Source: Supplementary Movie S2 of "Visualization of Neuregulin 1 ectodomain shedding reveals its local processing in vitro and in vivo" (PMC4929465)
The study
The authors built N-CISSOR, full-length zebrafish NRG1 (type I β1) with mCherry in the extracellular part and GFP at the intracellular end, to follow cutting of this transmembrane protein in cultured cells and zebrafish embryos. Cutting that releases the ectodomain should separate mCherry from GFP.

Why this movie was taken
It is part of testing the probe in living cells. Serum-starved HEK293T cells transiently expressing N-CISSOR were given PMA, an activator of protein kinase C; "+PMA" is printed in treated frames. It is a single panel, apparently the magnified view of the PMA-treated cell in the main figure. Colour is the mCherry/GFP ratio per pixel, from blue (low) to red (high); brightness is GFP intensity. White arrow and arrowhead are pointers added by the authors. Widefield fluorescence, 60x objective, one image per minute; the text states 1 h of imaging and a pre-stimulation baseline. No clock or scale bar is visible in the frames seen.

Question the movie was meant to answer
Does the mCherry/GFP ratio change after PMA is added, and if so when and where in the cell?

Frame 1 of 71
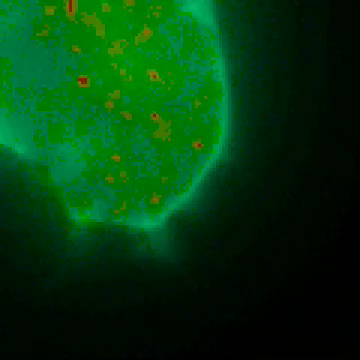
This HEK293T cell carries N-CISSOR in its membranes, with the mCherry-tagged NRG1 ectodomain facing outside the cell (or the lumen of secretory vesicles) and the GFP-tagged tail in the cytoplasm. NRG1 is made as a membrane-anchored precursor. In other work, metalloproteases such as ADAM17 cut its extracellular stalk, freeing the EGF-like domain to activate ErbB receptors on neighbouring cells. PMA activates protein kinase C, which is known to promote this shedding. If that happens here, mCherry should be lost from the cell surface while GFP stays behind, so the ratio should fall, probably first at the plasma membrane.

The cell is in its serum-starved baseline, with no "+PMA" label yet. GFP outlines a continuous bright surface and faint protrusions from the lower edge, so the probe has reached the plasma membrane. Most of the cell body has an intermediate ratio, as expected if much of the probe is intact, but the rim is already somewhat lower, perhaps from basal shedding; widefield blur or imperfect channel alignment could contribute. Scattered high-ratio puncta inside the cell are probably endosomes or lysosomes. The GFP tail faces the cytoplasm, so lumenal acid would dim it only after the probe is sorted into internal vesicles, whereas some red proteins are cut from their partners in lysosomes and accumulate [PMC10085801]. Retained or recaptured ectodomain fragments are another possibility, so these puncta need not contain intact NRG1.

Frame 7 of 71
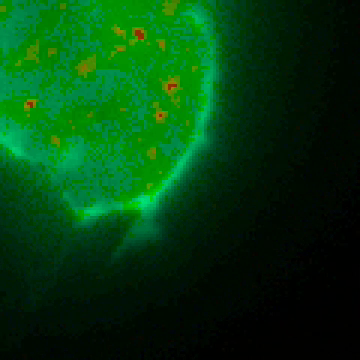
The cell is still at baseline, with no "+PMA" label, and its probe shows no sustained shift in ratio. The plasma membrane remains lower in mCherry/GFP than much of the interior, and the patchy variation within the cell body is not clearly beyond frame-to-frame fluctuation. Any basal shedding is therefore too slow, or too well balanced by delivery of new NRG1, to show over these minutes.

The cell itself is active. Its free edge draws in slightly, while a protrusion at the lower corner shrinks and then re-extends as a fan with a thin tip. This is probably ordinary actin-driven remodelling, so small brightness changes at the rim may reflect membrane folding rather than cleavage.

The high-ratio puncta rearrange from minute to minute, supporting their identity as mobile vesicles, probably endosomes or lysosomes carried along microtubules. One image per minute is too sparse to follow most of them individually or tell their direction of traffic.

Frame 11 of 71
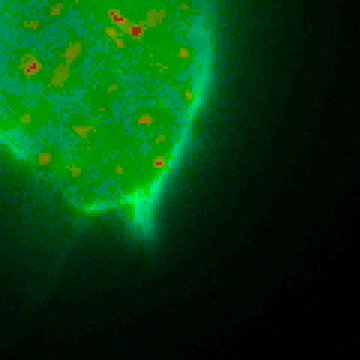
The cell is still in baseline, with no "+PMA" label, and it keeps reshaping its edge without a sustained fall in mCherry/GFP. The interior looks, if anything, slightly higher in ratio near the lower corner, but this is close to the earlier fluctuation, so neither faster shedding nor faster NRG1 delivery can be inferred.

The corner protrusion goes from a faint fan to a thin, redirected spike within a minute, then shortens and thickens into a bright wedge as the free side of the cell draws inward. Actin remodelling and contraction probably gather membrane there. GFP brightens while the ratio stays close to that of the neighbouring rim, which fits more folded or overlapping membrane better than local cleavage.

High-ratio vesicles keep changing position, and some lie just inside the membrane. None visibly fuses with it or passes its high ratio to the rim, so they could be endosomes near the surface rather than carriers delivering new NRG1.

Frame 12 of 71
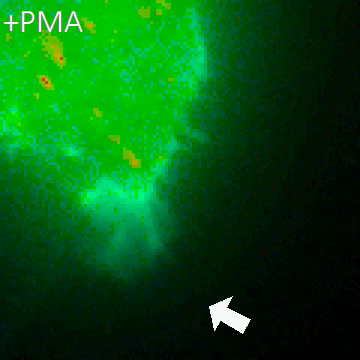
PMA is now on the cell, and the first visible response is in its shape rather than a clear loss of NRG1 ectodomain. The compact corner wedge has become a broad, folded fan of membrane, and the formerly smooth free edge is ragged, with a small side projection. In other cells, PMA-activated protein kinase C drives actin ruffling within minutes, so this is probably an early lamellipodium. However, this corner also made fans at baseline, and a focus shift during drug addition could expose thin membrane near the substrate.

The fan carries a low mCherry/GFP ratio, but about that of the rim before treatment, so it does not yet show new cleavage. The interior is brighter in GFP and, if anything, slightly higher and more uniform in ratio, opposite to the change expected from shedding. Fewer high-ratio vesicles stand out, which may also reflect the changed focus rather than their loss. The arrow marks still-empty space ahead of the fan.

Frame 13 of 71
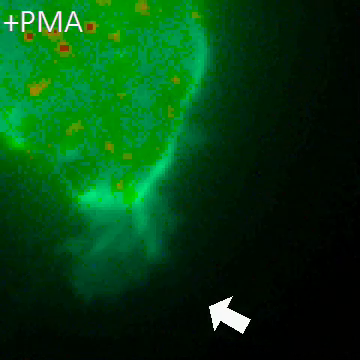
The cell keeps pushing membrane out at its lower corner, which strengthens the case for a PMA-driven lamellipodium: the fan reaches farther from the cell body, spreads away from the arrow, and thins into a sheet with streak-like folds or ribs. Protein kinase C probably promotes this through Rac-dependent actin assembly, though neither is labelled here. The sheet's mCherry/GFP ratio remains close to the rim's, so it probably carries the same surface pool of N-CISSOR, with no added loss of ectodomain yet visible.

Inside, the ratio becomes patchier and lower while GFP dims. This is the direction shedding would produce, but the free edge and vesicles sharpen at the same moment, so refocusing could explain it. The earlier ragged edge, brighter, more uniform interior and scarcity of vesicles were therefore probably largely focus effects of drug addition. Discrete high-ratio vesicles are again visible, one near the fan's base, so PMA has not cleared this compartment.

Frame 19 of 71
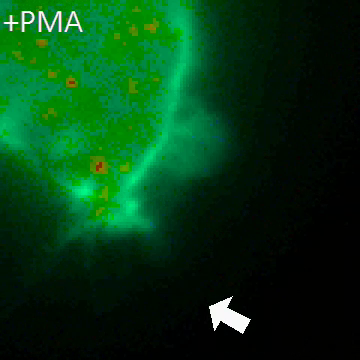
The cell redistributes its protrusive activity: the corner fan collapses as a second sheet of membrane grows from the free side. The fan shortens over several minutes and its membrane gathers into a bright, compact base. The side sheet starts as a small bump, spreads quickly, folds and then rounds out. Its minutes-long growth and folding fit actin-driven ruffling better than a simple bleb, and a second active site strengthens the case for a PMA effect. It arises where a faint projection was already present, so that part of the earlier ragged edge was probably real rather than a focus effect.

The cell body narrows and pushes a tongue of higher-ratio interior, with vesicles, into the base of the old fan. A prominent high-ratio vesicle appears there and then lies deeper inside, perhaps moving inward, though one-minute sampling leaves its identity uncertain.

Both sheets match the rim's low mCherry/GFP ratio, and the interior shows no sustained fall. Membrane remodelling therefore precedes any clear loss of NRG1 ectodomain.

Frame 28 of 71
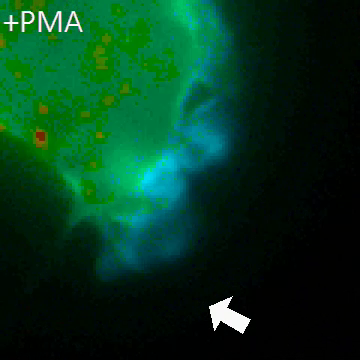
The cell now shows the first clear sign of NRG1 ectodomain loss, and it is local: mCherry/GFP falls in the ruffling membrane of the free side. About ten minutes into PMA treatment, low-ratio patches appear at the outer edge of the side sheet. Over the next five minutes they spread as ruffles form along this side and refill the corner. The opposite edge changes little, and the ruffles lead the drop by several minutes.

Thinness alone is a poor explanation, because earlier thin sheets kept the rim's ratio and a bright, GFP-rich fold is now low too. Channel mismatch in moving ruffles could add fringes, but hardly a lasting drop across whole sheets. Probably a metalloprotease such as ADAM17 cuts NRG1 there, leaving GFP-tagged stubs, though stubs cut elsewhere could also gather in ruffles.

The nearby interior becomes more uniform and slightly lower, perhaps from overlying membrane or internalised stubs. High-ratio vesicles cluster briefly beneath the side sheet, then disperse, and persist deeper inside.

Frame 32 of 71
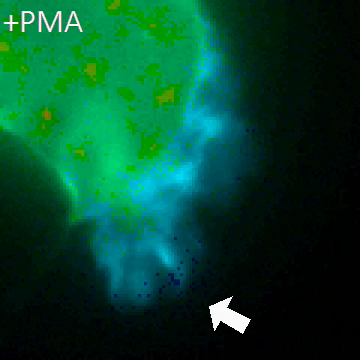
The cell's ectodomain loss is now sustained in the ruffling membrane and has deepened. About 20 minutes into PMA, mCherry/GFP is low across nearly the whole corner fan and along a more continuous band of the free side. The fan reforms and again reaches as far as its first extension after PMA, and a faint new sheet spreads from the side, yet both keep the low ratio. Persistence through this remodelling, with bright GFP in folds, fits NRG1 stubs retained in the membrane after shedding. Scattered lowest-ratio pixels increase near the fan's outer edge, perhaps the most complete loss, but mCherry is near background there and noise could produce them.

The interior now begins to follow. It still reads well above the ruffles, probably because uncut NRG1 in the secretory pathway dominates this thick region, but the part of it at the baseline's upper ratio level shrinks from about 40% to under 20% in four minutes. The opposite rim makes a similar small step down, with its lowest patch beside the corner. Shedding over the upper and lower cell surfaces, seen through the interior, could explain both. High-ratio vesicles appear briefly near the side membrane and fan base, then vanish from those sites, without visibly raising the ruffles' ratio.

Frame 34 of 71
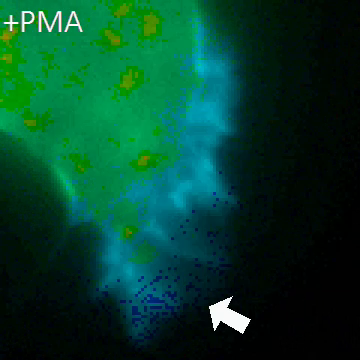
The cell carries its ectodomain-depleted membrane farther outward, and the deepest loss now concentrates at the leading end of the corner fan. The fan throws a thin sheet toward the arrow, then its tip advances past its earlier reach. The lowest-ratio pixels multiply from scattered specks into a cluster near that tip, where GFP is clearly present, so background noise alone is a weaker explanation than before. Further cleavage or delivery of NRG1 stubs into new membrane could produce this. However, if the channels were captured in sequence, fast-advancing membrane could also read falsely low, so the cluster needs to persist.

Along the free side, the faint sheet gives way to a broader ruffled band that keeps its low ratio, with low-ratio specks reaching over the adjoining cell body, probably from overlying ruffles. A higher-ratio spot and then a vesicle beside a dim, rounded patch appear in the fan's base, perhaps endosomes or macropinosomes entering it. The surrounding membrane stays low, so they bring no visible recovery of intact NRG1. The interior keeps slipping down, and low-ratio membrane extends along the opposite rim beside the corner, while the rest of that rim stays at its slightly reduced level. The loss is therefore deepest in the ruffles but not confined to them.

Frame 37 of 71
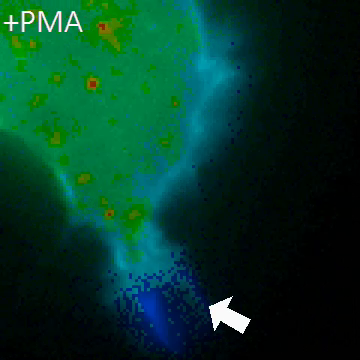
The cell's ectodomain loss deepens into a coherent zone at the far end of the corner fan, about 25 minutes into PMA. Minute by minute, the cluster of lowest mCherry/GFP fills in, and it now includes a GFP-bright fold. This persistence makes noise or a one-frame motion artefact unlikely as the main cause. The membrane there probably holds mostly GFP-tagged NRG1 stubs.

The ratio rises toward the fan's base through a speckled border, though the map draws the ratio in a few steps, so a smooth gradient can look abrupt. Membrane proteins normally mix by diffusion, so the gradient suggests continuing cleavage near the tip or slow exchange with the cell body, although out-of-focus mCherry from the thick interior could also raise the base's ratio.

Meanwhile, the sheet linking the fan to the free side withdraws and the side ruffles thin, leaving the fan on a narrower neck. Higher-ratio interior and vesicles enter this neck without restoring the tip. Near the corner, the opposite rim holds its low ratio in about half its membrane through these minutes, so shedding there looks slower and weaker than in the ruffles rather than absent.

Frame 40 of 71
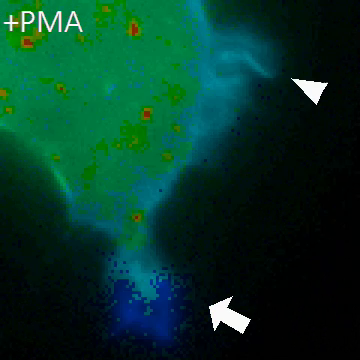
The cell shifts its ruffling back to the free side while the corner fan draws in slightly, and the two sites differ in NRG1 ectodomain loss. The side membrane first throws out short, finger-like folds, then a broad sheet with a curved crest toward the new arrowhead. Frame 38 repeats the previous image, so this takes about two minutes, a pace that fits actin-driven ruffling. The sheet has the side's low mCherry/GFP ratio but not the fan's deepest values, so fast protrusion alone does not produce that extreme drop.

The fan's lowest-ratio zone persists as its bright fold gives way to a broader, two-lobed tip. A higher-ratio wedge now reaches into it from the narrowing neck. Less-cleaved membrane or cytoplasm-borne vesicles may be entering, but thicker, folded membrane could also raise the ratio; one image cannot show recovery.

The opposite rim keeps falling: low-ratio membrane beside the corner grows from under half to about three-quarters, and some now appears farther along. Its bright crest flickers between levels, but the flank as a whole does not recover. Shedding therefore extends beyond the ruffles, more slowly.

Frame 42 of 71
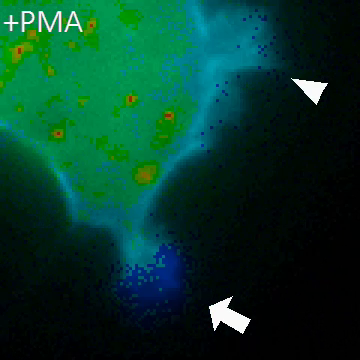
About 30 minutes into PMA, the cell's NRG1 ectodomain loss persists in the corner fan and begins to deepen on the free side. Lowest-ratio pixels appear near the side sheet's outer edge toward the arrowhead and remain as the sheet broadens. They are still scattered in dim membrane, where noise matters, but the fan's zone began similarly, so this may be the same process running later.

The fan draws back and rounds up while keeping its very low mCherry/GFP. The higher-ratio wedge shrinks, so it was not the start of recovery. Because retraction preserves the low ratio, false readings from rapid outward motion are less likely; stubs probably stay in the membrane.

Higher-ratio interior fills the neck, then withdraws, leaving it nearer the rim's ratio. A larger, diffuse high-ratio body then lies just above the neck, perhaps clustered or out-of-focus endosomes. The opposite rim fluctuates from image to image but stays low beside the corner and gains low-ratio membrane farther along, while the first such pixels flicker in the interior, as slow shedding across the rest of the surface would produce.

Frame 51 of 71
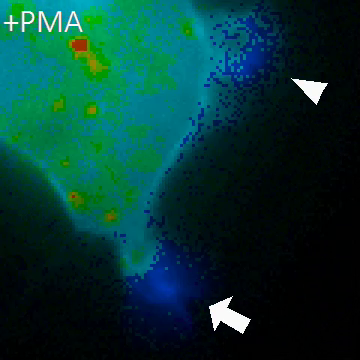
About 40 minutes into PMA, the cell has a second site of deep NRG1 ectodomain loss. In the side sheet near the arrowhead, scattered lowest-ratio pixels gather at the outer edge as the sheet ruffles, then fill into a cluster around GFP-bright membrane. This repeats the fan's sequence roughly 15 minutes later, so the extreme drop is probably a general late stage of shedding in ruffles. Similar pixels now line the free rim between the sites. The opposite rim lacks them, although about half of its membrane away from the corner has reached the level the side ruffles first fell to.

The fan reshapes but stays depleted, even as high-ratio bodies enter its neck, linger for minutes and largely leave, so they deliver little intact NRG1 to the tip.

The interior's ratio keeps falling, unevenly: low-ratio pixels spread from its margins, reach nearly a third of its deeper part, recede, then return to that extent. The back-and-forth probably reflects focus or ruffles passing over the cell, but the trend has now run for many minutes. Cleavage on the upper and lower surfaces, internalised stubs, or both could produce it.

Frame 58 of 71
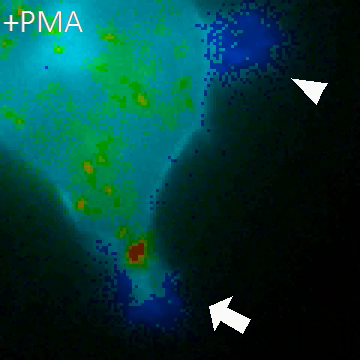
By about 45 minutes into PMA, the cell's NRG1 ectodomain loss on the free side matches the fan's. The side sheet's lowest-ratio cluster becomes a nearly continuous, GFP-bright zone near the arrowhead, and the signal persists as the sheet narrows, spreads and rounds up. This fits GFP-tagged stubs held in the ruffle. Lowest-ratio pixels also flicker on the opposite flank beside the fan, strongest for a minute or two and then fewer, while the rest of that rim is spared this deepest level.

The fan shortens while its tip stays depleted. A higher-ratio wedge extends into it from the neck, probably as thicker cell body advances. A strongly high-ratio body, probably a large endosome or cluster, appears to move down into the neck within a few minutes, then lingers without visibly restoring the tip.

The interior makes its second clear step down: about half or more of it now has the ratio the side ruffles first fell to, for four images running, so refocusing is unlikely to be the sole cause. A GFP-bright, lower-ratio region deep in the cell could hold internalised stubs. In a wider view of the same cell, such bright, low-ratio areas extend in from another ruffling edge, so membrane lying over the cell body is at least as likely.

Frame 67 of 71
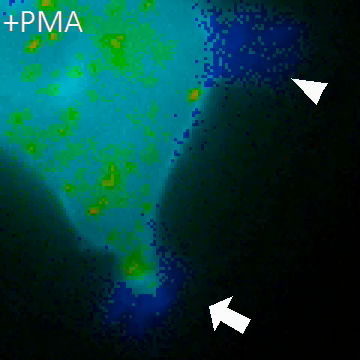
About 55 minutes into PMA, the cell holds its NRG1 ectodomain loss at both ruffling sites with no sign of recovery. The side sheet narrows, then spreads to the arrowhead with very low mCherry/GFP throughout, and the fan's tip re-forms around the neck equally depleted. Cleavage there probably still outpaces supply of intact NRG1, although values at the bottom of the ratio scale could hide further loss.

Lowest-ratio pixels thicken along the free rim and then partly recede. Those on the opposite flank come and go and are now mostly absent, but that rim keeps the lower level it has gradually reached, so only its deepest loss is intermittent.

The neck's high-ratio body loses its extreme ratio over several minutes, perhaps dispersing or leaving focus, without restoring the tip. Another flares and fades deep in the cell within minutes.

The GFP-bright, lower-ratio interior region gains scattered lowest-ratio pixels, then dims and loses them. Such rapid change fits ruffled membrane over the cell better than a lasting internal store of stubs, though moving endosomes remain possible.

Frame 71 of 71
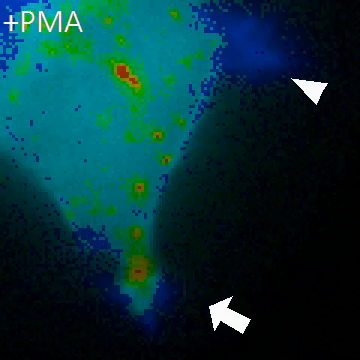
About an hour into PMA, the cell's NRG1 ectodomain loss is still deepest in its ruffles and now reaches farther over the cell. The side sheet becomes almost uniformly very low in mCherry/GFP while staying GFP-bright, as expected if it holds mostly stubs. The fan swells to one side, then collapses into depleted flaps around a higher-ratio neck that pushes nearly to its tip, probably cell body advancing rather than NRG1 recovering.

Lowest-ratio pixels return to the opposite flank and gather into a patch in the last two images. Far from the fan, a GFP-bright part of the cell body also drops to the lowest level and grows; in a wider view it spreads in from other ruffling edges, which are equally depleted. The interior is almost wholly lower than at baseline. Surface shedding or internalised stubs could explain this. Bleaching is unlikely, because a DMSO-treated cell in the companion movie drifts to a higher ratio over the same hour.

High-ratio vesicles persist, several lined up toward the neck, perhaps along microtubules. The movie shows local loss following ruffling, then slower loss elsewhere. A companion cell given PMA with the metalloprotease inhibitor GM6001 ruffles but keeps its ratio, which supports metalloprotease cleavage without naming the enzyme.

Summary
HEK293T cells anchor N-CISSOR in their membranes. Cleavage of the NRG1 stalk should release the mCherry ectodomain and leave a GFP-tagged stub, lowering mCherry/GFP. During the 10-minute baseline, the cell reshapes its edge but its ratio shows no sustained fall. PMA is present from frame 12, two minutes after the last baseline image by the companion movie's clock, and membrane already fans out at the lower corner, probably by actin-driven ruffling downstream of protein kinase C. In other cells PMA activates Rac within 1–2 minutes [PMC3288050]. A second sheet grows from the free side by frame 19.

The ratio falls later: about ten minutes into PMA in the side ruffles, and within a minute or two in the corner. The fan's tip reaches very low values by 22–25 minutes, and the side sheet follows by 40–45 minutes. Both stay depleted through retraction and regrowth to the end, about an hour into PMA. The interior and the opposite rim follow more slowly but steadily, stepping down from about 20 minutes and again by 45 minutes; only the deepest values on the opposite rim are intermittent. High-ratio vesicles persist. Probably a metalloprotease such as ADAM17 cuts NRG1, but no protease is seen here.

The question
Yes, this cell's mCherry/GFP ratio falls after PMA, and the movie answers when and where clearly for this one cell. Frames 1–13 show no sustained fall despite early ruffling. Frames 19–28 bracket the onset at the free side and corner, frames 34–42 show deep loss in the fan, and frames 48–58 show it developing at the side sheet. The interior and opposite rim start to fall around frames 29–34 and remain above the ruffles. The ratio is drawn in a few steps, so smaller early changes could be hidden and boundaries look sharper than they are.

Alone, this movie only partly shows that PMA-induced shedding is the cause. The companion movie supplies controls, one cell each: a DMSO-treated cell shows no fall, its ratio drifting up over the hour, so bleaching is an unlikely explanation, and a cell given PMA with the metalloprotease inhibitor GM6001 ruffles but keeps its ratio. Together they support PMA-induced metalloprotease cleavage. Background errors still matter in thin membrane, though persistence in GFP-bright folds argues against noise alone.

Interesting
1. Ruffling precedes deep loss at both sites, about 15 minutes apart, and a wider view shows other ruffling edges of this cell becoming deeply depleted too. The GM6001 cell shows that ruffling does not need shedding and does not by itself lower the ratio. Whether shedding needs ruffling is open: PMA-treated cells in another movie lose ratio across the whole cell body with less conspicuous ruffling. PMA raises mature ADAM17 at the surface of HEK293 cells [PMC5059621], and PKCδ phosphorylation of the NRG1 tail promotes its cleavage [PMC5120278], so ruffles may only collect protease or stubs. Blocking Arp2/3 or Rac would test this.

2. The fan's tip stays more depleted than its neck for over 30 minutes, although diffusion should mix membrane proteins. Cleavage may continue locally, or the neck may restrict exchange; thick cytoplasm containing intact probe and the stepped ratio scale could exaggerate the border. I am moderately sure it is real. Confocal or TIRF imaging and photobleaching of GFP across the neck, with an uncleavable probe as control, would test this.

3. High-ratio vesicles persist before and throughout PMA and line up toward the neck at the end. Larger high-ratio bodies also occur in the DMSO-treated cell, so they do not require PMA. They may be endolysosomes that retain mCherry after GFP is lost, or recaptured ectodomain. Their persistence is clear; their identity is a guess. Rab and LysoTracker co-imaging, bafilomycin and uptake of tagged ectodomain would distinguish these.

